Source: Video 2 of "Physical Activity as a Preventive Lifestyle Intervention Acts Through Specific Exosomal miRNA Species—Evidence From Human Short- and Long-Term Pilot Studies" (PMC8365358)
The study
The authors isolate exosome-enriched vesicles from human blood serum with a precipitation reagent, to compare vesicle microRNAs of young adults before and after half a year of training and of long-trained seniors.

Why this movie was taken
It is part of the quality control of the vesicle preparations. Vesicles in suspension were incubated for 1 h with a fluorescent antibody, either anti-CD63-FITC or anti-CD81-PE/Cy7 (exosome surface proteins), and filmed in a NanoSight NS300, first in fluorescence mode (only labelled particles should show), then in light scatter mode (all particles). Bright spots on the dark field are individual particles; there are no cells. Single greyscale panel, 640 by 480 pixels, 240 frames. The file has no descriptive caption, so which antibody and which mode is shown is unsure. The methods give 60-s captures for the particle tracking; the time span of this file, frame interval and scale are not stated, and no clock or scale bar is visible.

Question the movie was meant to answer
Are particles detectable in this labelled preparation, how many, and how do they look and behave over time?

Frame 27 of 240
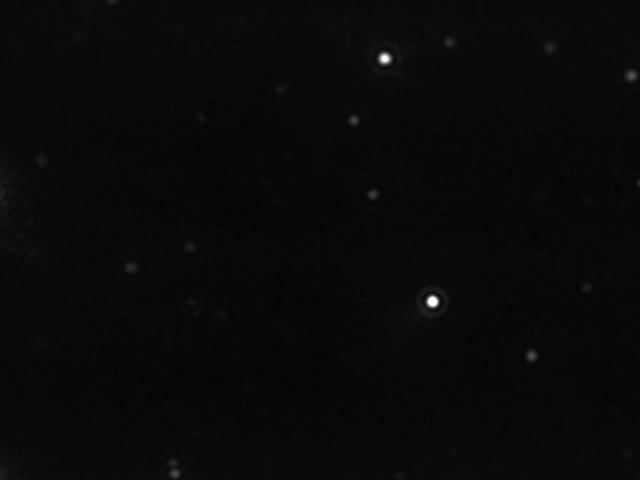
The serum particles are dispersed in suspension, sparse and well separated: I count roughly twenty, two of them far brighter than the rest. Exosomes, known from other work, are membrane vesicles of roughly 30-150 nm that form inside multivesicular endosomes and leave the cell when these fuse with the plasma membrane, carrying microRNA. CD63 and CD81 are tetraspanins spanning the vesicle membrane, so an antibody can bind their outer loops on intact vesicles. Serum mixes vesicles from blood cells, platelets, endothelium and other tissues, and precipitation can also bring down lipoproteins and protein aggregates. The labelling therefore asks which particles carry an exosome marker, while tracking their Brownian motion estimates size, since smaller particles diffuse faster.

The wide brightness range points to a mixed population or different depths of focus. If this is scatter mode, the two brightest are probably large vesicles, aggregates or lipoproteins, because scattering rises steeply with size; if fluorescence, they may carry more antibody, or be clumps of antibody. Their rings are diffraction, not membranes. Two particles near the lower edge lie almost touching, either bound together or overlapping by chance. The close-up holds only faint particles, probably small, weakly labelled or out of focus. One frame cannot show motion or prove exosome identity.

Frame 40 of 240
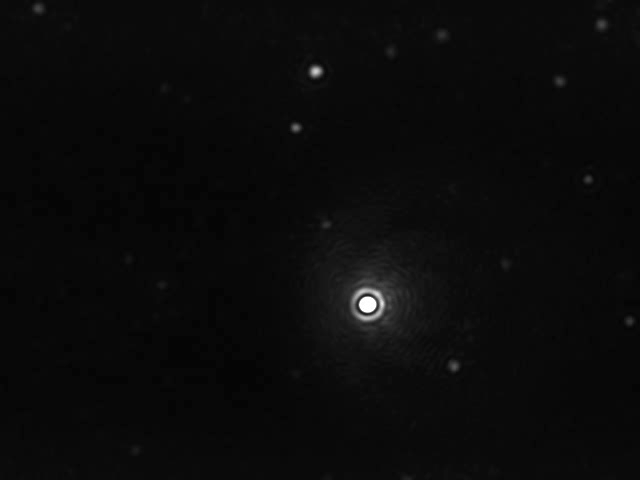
The particles are carried by a shared flow while each one diffuses independently. Nearly all shift about a tenth of the field width the same way; some leave at one side and others enter at the opposite side, so the count stays near twenty. The speed is steady, so the suspension is probably being pumped through the chamber; elsewhere, slow pumped flow is used to limit bleaching when labelled vesicles are filmed (PMC4641874). The two brightest particles and several mid-bright ones travel almost in step, whereas some dimmer ones stray well off the common path, as expected if they are smaller and diffuse faster. Sizing must therefore subtract the drift.

The pair near the lower edge moves apart, so those particles overlapped by chance or touched only briefly, rather than being stably bound.

One of the brightest nearly fades and recovers twice, each time within a few frames; the other waxes, wanes and flares, its halo being scattered or stray light. Such reversals argue against growth or antibody uptake. An irregular aggregate tumbling in the laser is my best guess, favouring scatter mode, though changing depth or illumination could contribute.

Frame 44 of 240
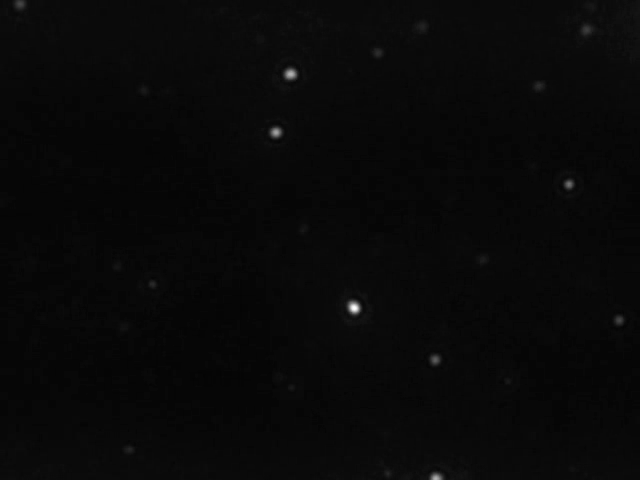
The brightest particle probably keeps tumbling as it drifts: it dims, regains most of its brightness, then drops to its weakest of this interval, while several other particles hold steady or brighten, so the laser is not simply dimming. Its rings weaken and strengthen without clearly widening, which fits changing scatter from an irregular aggregate better than a move out of focus. Bleaching would not reverse, and a particle carrying many dyes should average out their blinking, so scatter mode remains likelier, though unproven.

The shared flow continues in the same direction, but the two brightest particles no longer keep step, the brightest covering only about half the other's distance. Particles in the upper half mostly travel farther, so flow speed may vary across the chamber; the earlier link between keeping step and large size was therefore too simple. A mid-bright particle enters across the lower edge, showing exchange with suspension outside the field.

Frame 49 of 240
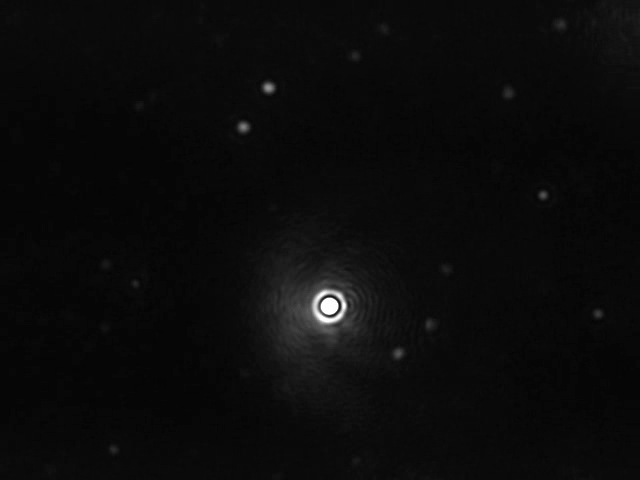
The brightest particle probably turns a more strongly scattering side toward the optics. It recovers from its weakest point at once, dips slightly, then climbs to a flare that throws a broad halo, while its main ring stays about the same width. Its two upper neighbours do not follow it together: in the flare frame one recovers from a brief fade while the other weakens, so a laser surge is unlikely. The saturated centre does not mean growth. Such a swing fits a large serum aggregate or lipoprotein cluster in scatter mode better than one labelled exosome, though its identity is unproven, and its glare could hide weak vesicles.

The shared flow continues, but individual diffusion shows: two mid-bright particles in the upper half draw closer without joining. The brightest particle now moves about as far as many others, so its earlier lag was temporary, and the faster upper-half flow suggested earlier is no longer clear.

A faint particle gradually appears beside the brightest one, probably rising into the illuminated depth, not budding off, while the recent arrival at the lower edge disappears, probably crossing back out. The count therefore samples a moving population.

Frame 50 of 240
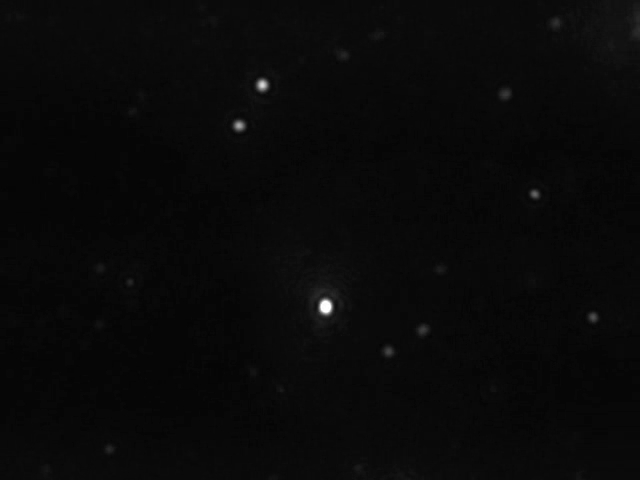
The brightest particle probably turns a weakly scattering side toward the optics again, losing its flare and broad halo within one frame. It keeps a compact, slightly oval core, and its faint inner ring stays at about the same radius, so it has neither shrunk nor clearly left focus. The two mid-bright particles above it brighten slightly meanwhile, which again argues against a laser change. This is another reversal in the same flicker, not a lasting event. The oval core hints at an irregular aggregate, but one saturated image cannot settle its shape.

With the glare gone, two weak particles show below it. At least one was probably masked before, which supports the earlier concern that a strong scatterer makes the count miss faint vesicles.

The shared flow continues, while unequal steps, including one near neighbour's sideways step, reveal individual diffusion. The upper pair keeps its spacing, giving no sign of binding. A glow strengthens at the upstream edge, probably from another strong scatterer about to enter.

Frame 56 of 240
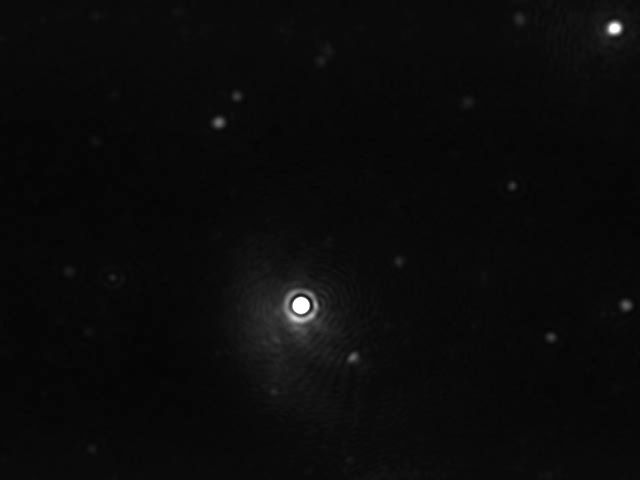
The brightest particle probably turns through weak and strong scattering orientations again. It recovers its ring, fades to a compact core, then flares with a broad halo in a single frame. Fine ripples cross this halo, as they did in its earlier flares, resembling interference of coherent laser light; fluorescence is largely incoherent, so scatter mode gains support, though internal reflections, or laser light leaking past a fluorescence filter, could give the same ripples. Other particles do not surge together, and the upper pair's partners brighten and dim out of step.

A second strong scatterer enters at the upstream edge, confirming that the glow there came from an approaching particle, and a mid-bright one follows farther down. A dim particle beside the brightest fades before the flare, so it probably left the illuminated depth and was not first lost to glare.

The shared drift continues, but several dim particles cover nearly twice the brightest one's distance while others cover less, as individual diffusion would produce. The upper pair's spacing shrinks, widens and shrinks again, arguing against stable binding.

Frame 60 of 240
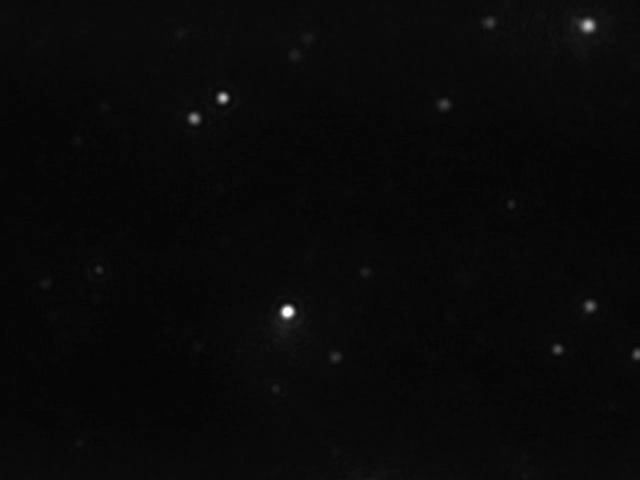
The brightest particle goes through another weak-strong-weak cycle, probably still tumbling: it loses its flare to a compact core, regains its ring and a modest halo for two frames, then dims again, with no clear lasting change in size. The tumbling account now needs some caution. Several upper-half particles, including both members of the upper pair, brighten as it first dims and fade as it recovers. Both pair members, however, brighten again one frame before it dims, so the inverse match is loose. Shifting illumination or depth may still contribute, although a steadier particle near the upstream edge argues against a uniform laser change.

Diffusion rivals the shared drift here. Most particles still move downstream, but one mid-bright particle in the lower half shifts slightly upstream, another moves mainly across the flow, and the second strong scatterer covers about twice the brightest one's distance. The upper pair changes orientation and ends slightly farther apart, again suggesting unbound neighbours. Another particle enters at the upstream edge, continuing the exchange with suspension outside the field.

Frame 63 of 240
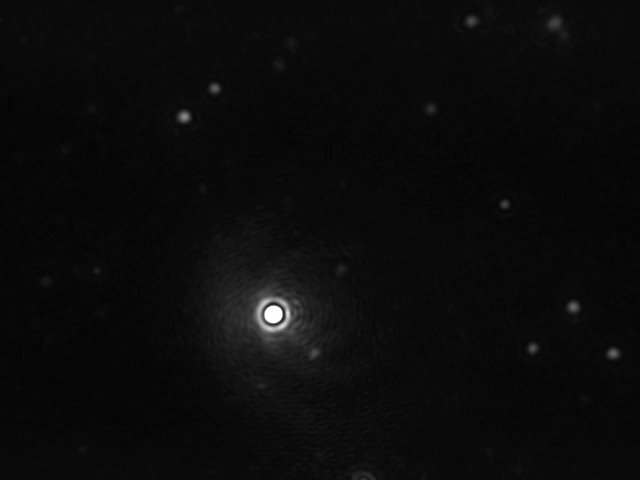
The brightest particle probably keeps turning through strong and weak scattering orientations: it brightens with a ring and modest halo, eases back, then flares again with a rippled halo. The second strong scatterer does the opposite, fading to an uneven spot with a faint companion below it, which may be a lobe of an aggregate or a weak particle its glare had hidden. The right-hand member of the upper pair also dims as the brightest brightens and partly recovers between its two peaks, while its partner and the particles near the upstream edge change little. This repeats the inverse pattern, so shifting local illumination remains a rival to tumbling.

The drift is very uneven: the second scatterer covers about twice the brightest one's distance, whereas two dim particles near the downstream edge hardly advance, perhaps because diffusion offsets the flow. The upper pair separates further, again arguing against binding. Rings emerge at the lower edge, probably from an out-of-focus particle entering the field.

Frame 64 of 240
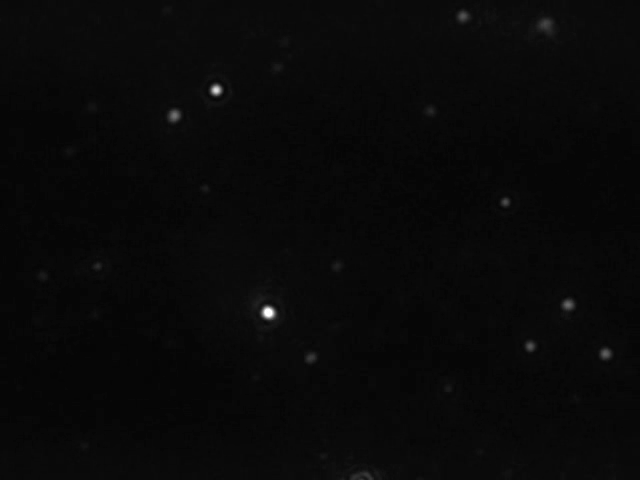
The brightest particle probably turns back to a weakly scattering orientation: within one frame it loses its ring and rippled halo, leaving a compact core, another reversal and not a loss of material. The right-hand member of the upper pair brightens and gains a faint ring at the same moment, while its partner dims slightly and the particles near the upstream edge hold fairly steady. The inverse pattern thus recurs in one particle but not in its close neighbour, so a broad shift in illumination explains it poorly. Independent tumbling or small depth changes fit better, though uneven local light remains possible.

Diffusion is strong against the drift. The left-hand pair member moves clearly downstream while its partner edges upstream, widening their gap and again arguing against binding; several dim particles also stall or step back. The second scatterer stays blurred and its faint companion is no longer distinct, so neither explanation for it is settled. A faint particle appears in the lower half, well away from the flare, probably entering the illuminated depth.

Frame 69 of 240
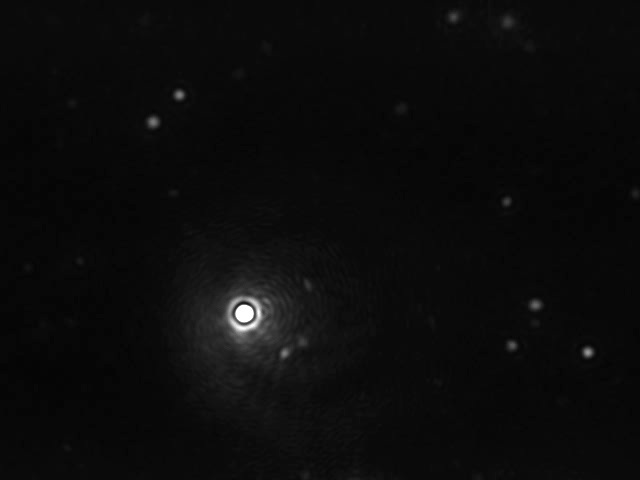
The brightest particle probably tumbles on: it brightens modestly, eases back, then flares within one frame with a broad rippled halo. The right-hand member of the upper pair nearly fades out as the brightest eases, then recovers with the flare, while its partner stays bright. This breaks the inverse pattern noted earlier, favouring independent turning or depth changes in each particle over one shared illumination shift.

Weak particles inside the halo look stretched at the flare. They have probably not changed shape; their light seems to interfere with the halo, which again favours scatter mode. One of them had appeared and strengthened before the flare, so it probably entered the illuminated depth.

The second scatterer's faint companion is visible again and lies farther away, so it is more likely a separate particle than an aggregate's lobe. The shared drift persists, but one mid-field particle makes almost no net progress, and the upper pair closes up without touching. The rings at the lower edge fade, so that particle did not enter as I suggested.

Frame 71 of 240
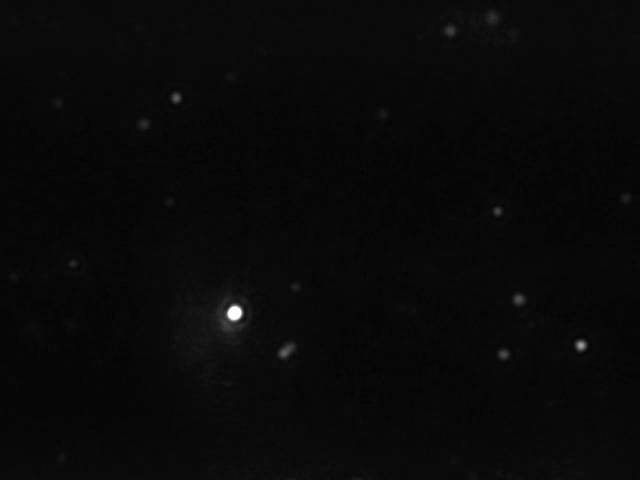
Two weak particles beside the brightest one come together, so their images overlap as one short, two-lobed spot. The trailing one is carried downstream while the leading one barely advances, so unequal diffusion on top of the shared drift probably closed the gap. They may be touching or merely aligned at different depths. Only continued travel as a pair would support binding, and an earlier pair in this sample separated. Until they part, particle tracking could count them as one larger object.

The brightest particle loses its flare, slightly at first and then mostly in the next frame, down to a compact core, probably another turn to a weak orientation. As its halo fades, the third nearby particle, which looked stretched, becomes round again, supporting interference over a real shape change.

The left-hand member of the upper pair dims with the brightest this time, while its partner ends only slightly dimmer. No fixed brightness relation holds, which again favours independent turning or depth changes.

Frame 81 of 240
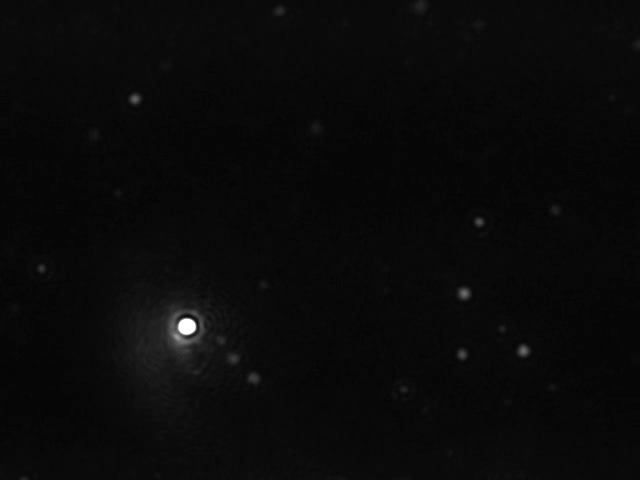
The two weak particles that had merged in the image are probably unbound: they come apart within two frames, swing around each other with changing spacing, nearly touch again, then separate widely. Free diffusion in a shared flow explains this better than a vesicle dimer, which should keep a fixed spacing unless turning foreshortened it. Their contact was probably an overlap in projection, so tracking could briefly have counted two particles as one.

A third weak particle emerges from beside the brightest one and falls steadily behind, as the brightest drifts downstream while it barely advances. It was probably hidden by glare or just out of depth; nothing indicates budding.

The brightest particle fades to its weakest of this interval, regains its ring, eases, then flares with a rippled halo, continuing the probable tumbling. In the upper pair, the right-hand member almost vanishes while its partner stays visible, then the two reverse, so each particle varies independently. Another particle crosses in at the upper edge, and the sampled population keeps turning over.

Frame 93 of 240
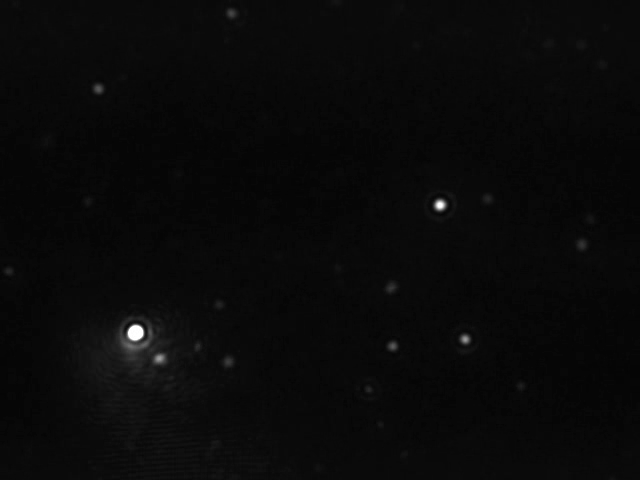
The particle in the upstream half, well above the lower cluster, brightens over most of this interval and keeps a clear ring instead of flickering back. It has probably drifted toward the focal plane or the brightest part of the laser beam; a slow turn of an irregular particle is possible. Meanwhile the brightest particle fades, flares and swings twice more, so the two do not share an illumination change.

The two weak particles below the brightest one nearly touch again, then separate widely, further evidence against binding. The nearer one keeps roughly the same distance from the brightest for most of the interval, then closes in and brightens, so shared drift explains their travel better than a rigid link.

Farther upstream, two neighbours pass close together; one fades out while the other strengthens. Particle tracking could swap such identities and distort the sizing. Straight fringes beside the last flare again favour coherent scatter, without establishing exosome identity.

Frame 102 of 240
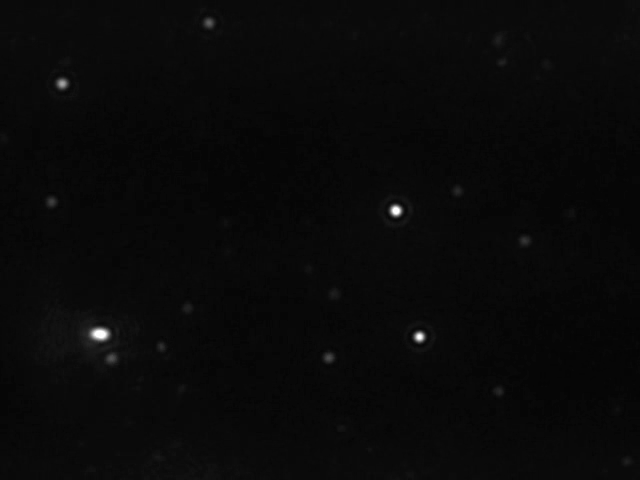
The brightest particle probably turns through another weak orientation, then one that shows its irregular form: after fading to a small core it regains its ring for several frames, then becomes clearly oval along the flow for one frame. Its bright neighbours stay round with clear rings, so camera shake or lens distortion is an unlikely cause, though its own movement during the exposure remains possible. Its diffusion is better evidence for size: since tracking began its random wandering has been several times slower than that of dim particles, as expected of a body several times larger. An aggregate therefore gains support. The earlier fade needs caution, because two other bright particles briefly lose their rings and look slightly smeared in the same frame, so a shared disturbance may have contributed.

The bright particle in the upstream half, lower of the two with rings, strengthens despite that dip, as its upper neighbour did earlier; it is probably drifting toward focus.

Of the two weak particles that once overlapped, one closes in on the brightest while the other falls away and fades, probably leaving the illuminated depth. Their divergence further argues against binding. Shared drift continues at unequal steps, and one particle exits downstream.

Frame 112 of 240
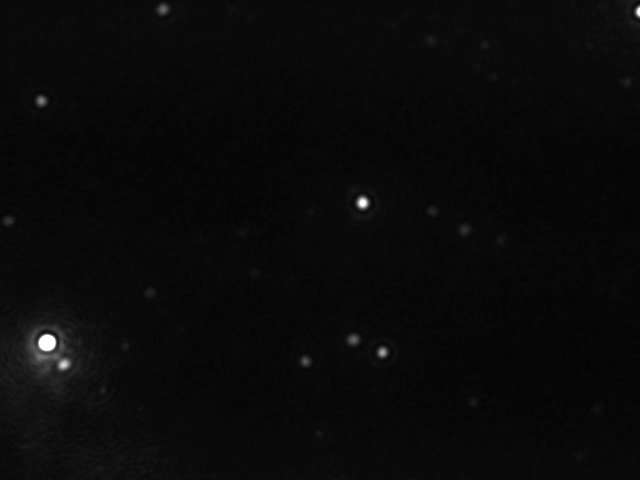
A particle is probably rising into the illuminated depth between two brighter neighbours in the lower half: barely detectable at first beside the ringed one, it strengthens over several frames while its spacing from that neighbour varies. A vesicle budding off is not needed to explain this. The ringed neighbour meanwhile dims, so I should correct my earlier reading: it was not steadily approaching focus, but has probably passed through its best depth or turned. The other ringed particle above it stays bright.

The brightest particle's oval outline lasts only briefly. It flares round, shrinks to a slightly oval core and ends with a moderate halo, consistent with a tumbling aggregate, though saturation conceals its true shape. The weak particle below it travels alongside and ends brighter. Their changing spacing argues against a rigid link, and the halo's interference may add to its light.

Shared drift continues at unequal steps. A strong scatterer crosses in at the upstream corner, preceded by its glow, renewing the sampled population.

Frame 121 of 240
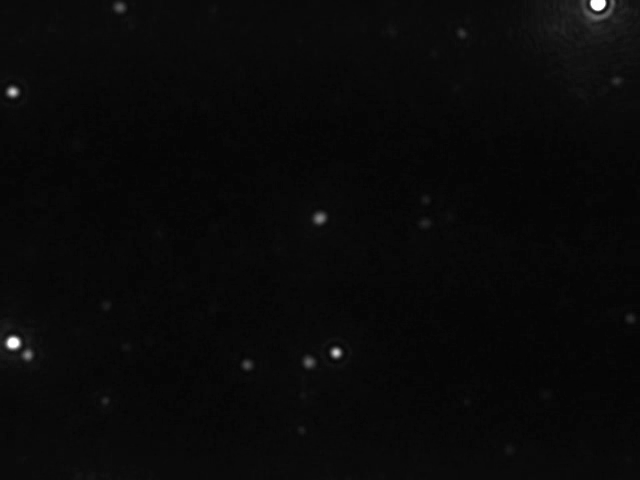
The bright, ringed particle at mid-field is probably drifting out of focus: it dims over most of the interval and loses its ring without recovering. Unequal diffusion remains clear within the shared drift, as one of two dim particles behind it travels about six times farther than the other.

The brightest particle, now near the downstream edge, flares once and relapses, probably tumbling. The particle beside it needs a more cautious reading than I gave before: after closing in, it keeps a nearly steady spacing while its direction swings around. This could be chance co-drift or a loose tether; direct membrane contact is unlikely, because vesicles this small would merge into one spot. The newcomer in the lower half nears its ringed neighbour, then separates again, suggesting no binding.

The strong scatterer from the upstream corner moves inward with its halo, another particle enters lower on that edge, and one exits downstream, so the sampled population keeps renewing.

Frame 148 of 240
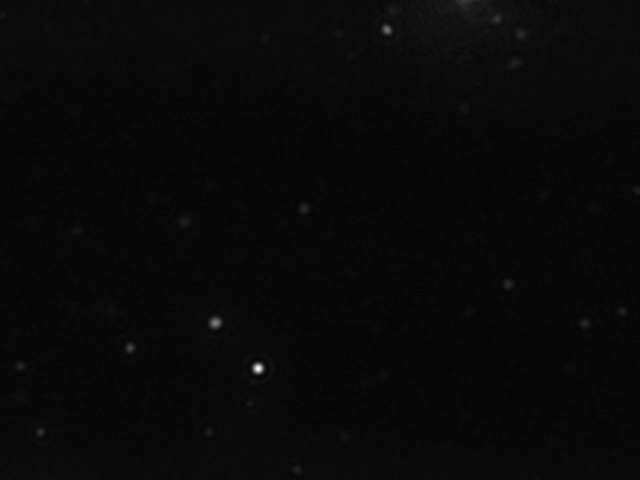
The suspension keeps renewing by flow: the brightest particle is carried out across the downstream edge early on, with its ringed neighbour above, so this population has lost its strongest scatterers there. The companion of the brightest lingers just inside the edge, hardly advancing at first, before leaving too. That weakens the tether idea and favours chance co-drift, though I can no longer see the partner.

The newcomer in the lower half and its ringed neighbour close in until their images merge into one elongated spot for about two frames. They then reappear with the newcomer on the other side and separate to over twice their starting distance. Passing at different depths, or a brief contact without lasting binding, explains this well; during the overlap, tracking would count one larger particle and could swap the two identities. The ringed one stays fairly bright, so it is probably holding near focus.

I should correct the mid-field particle: its dimming did reverse. It nearly vanishes, recovers, then fades again, so it probably wanders in depth or turns rather than simply leaving focus.

The upstream-corner scatterer drifts along the upper edge and crosses out, leaving only its glow, in which several weak particles show.

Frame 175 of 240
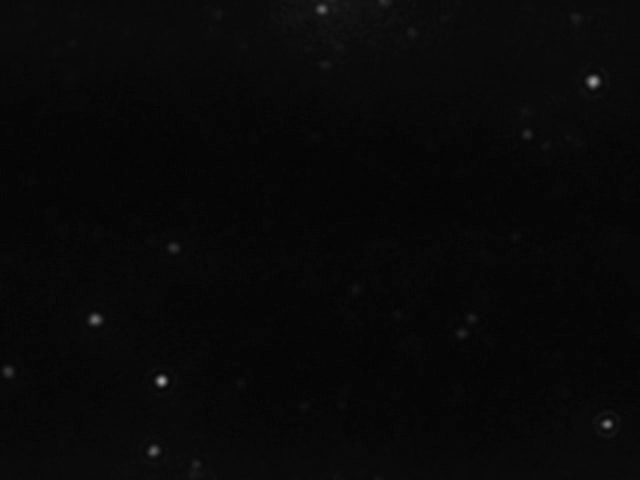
The suspension is still drifting and renewing itself. A new strong scatterer crosses the upstream edge behind its own glow, a ringed particle follows lower on that edge, and a dim one leaves downstream.

In the lower half, the newcomer and its ringed neighbour keep separating, further evidence against binding. Both dim together, then recover, so I should correct my earlier reading: the ringed one does not hold steadily near focus. A close third particle stays steady, so a uniform laser change is unlikely; local illumination, depth or coincident turning could explain it. A dim particle below them meanwhile brightens and gains a ring, probably nearing focus.

Upstream, two weak particles converge until nearly touching, then stay close while their spacing roughly doubles and halves and their direction swings around. They probably co-drift, though a loose tether is possible; tracking could swap their identities.

The off-field scatterer's glow weakens as it passes along the upper edge, yet the particles within it remain visible, so they are real particles and not part of its halo.

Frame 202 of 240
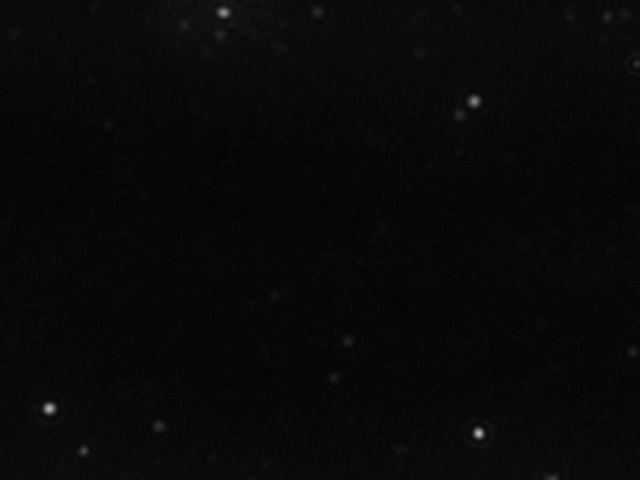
The suspension still renews itself by shared flow plus individual diffusion. Most well-tracked particles drift about a fifth of the field downstream; two leave over that edge, while a ringed one enters upstream.

The ringed particle at the lower upstream side flickers and does not simply brighten. It nearly fades about a third of the way through, recovers, and then saturates repeatedly, falling back between peaks within one or a few frames. The strong scatterer above stays steadier, so the laser is not pulsing. Turning of an irregular particle is possible, but this one wanders about as widely as dim particles do, so it is probably not a large aggregate.

A weak particle near the upper scatterer advances only about half as far, so the scatterer catches it up until they nearly touch. Unequal diffusion explains this without attraction, and contact is unproven.

The two weak co-drifters keep travelling together, but their spacing about doubles, weakening the tether idea without excluding it.

Depth exchange is probably also at work: one dim particle fades out well inside the field, while another strengthens behind the downstream ringed one. I should correct the particle below that ringed one: it dims, regains its ring briefly, and ends weak, so its approach to focus did not last.

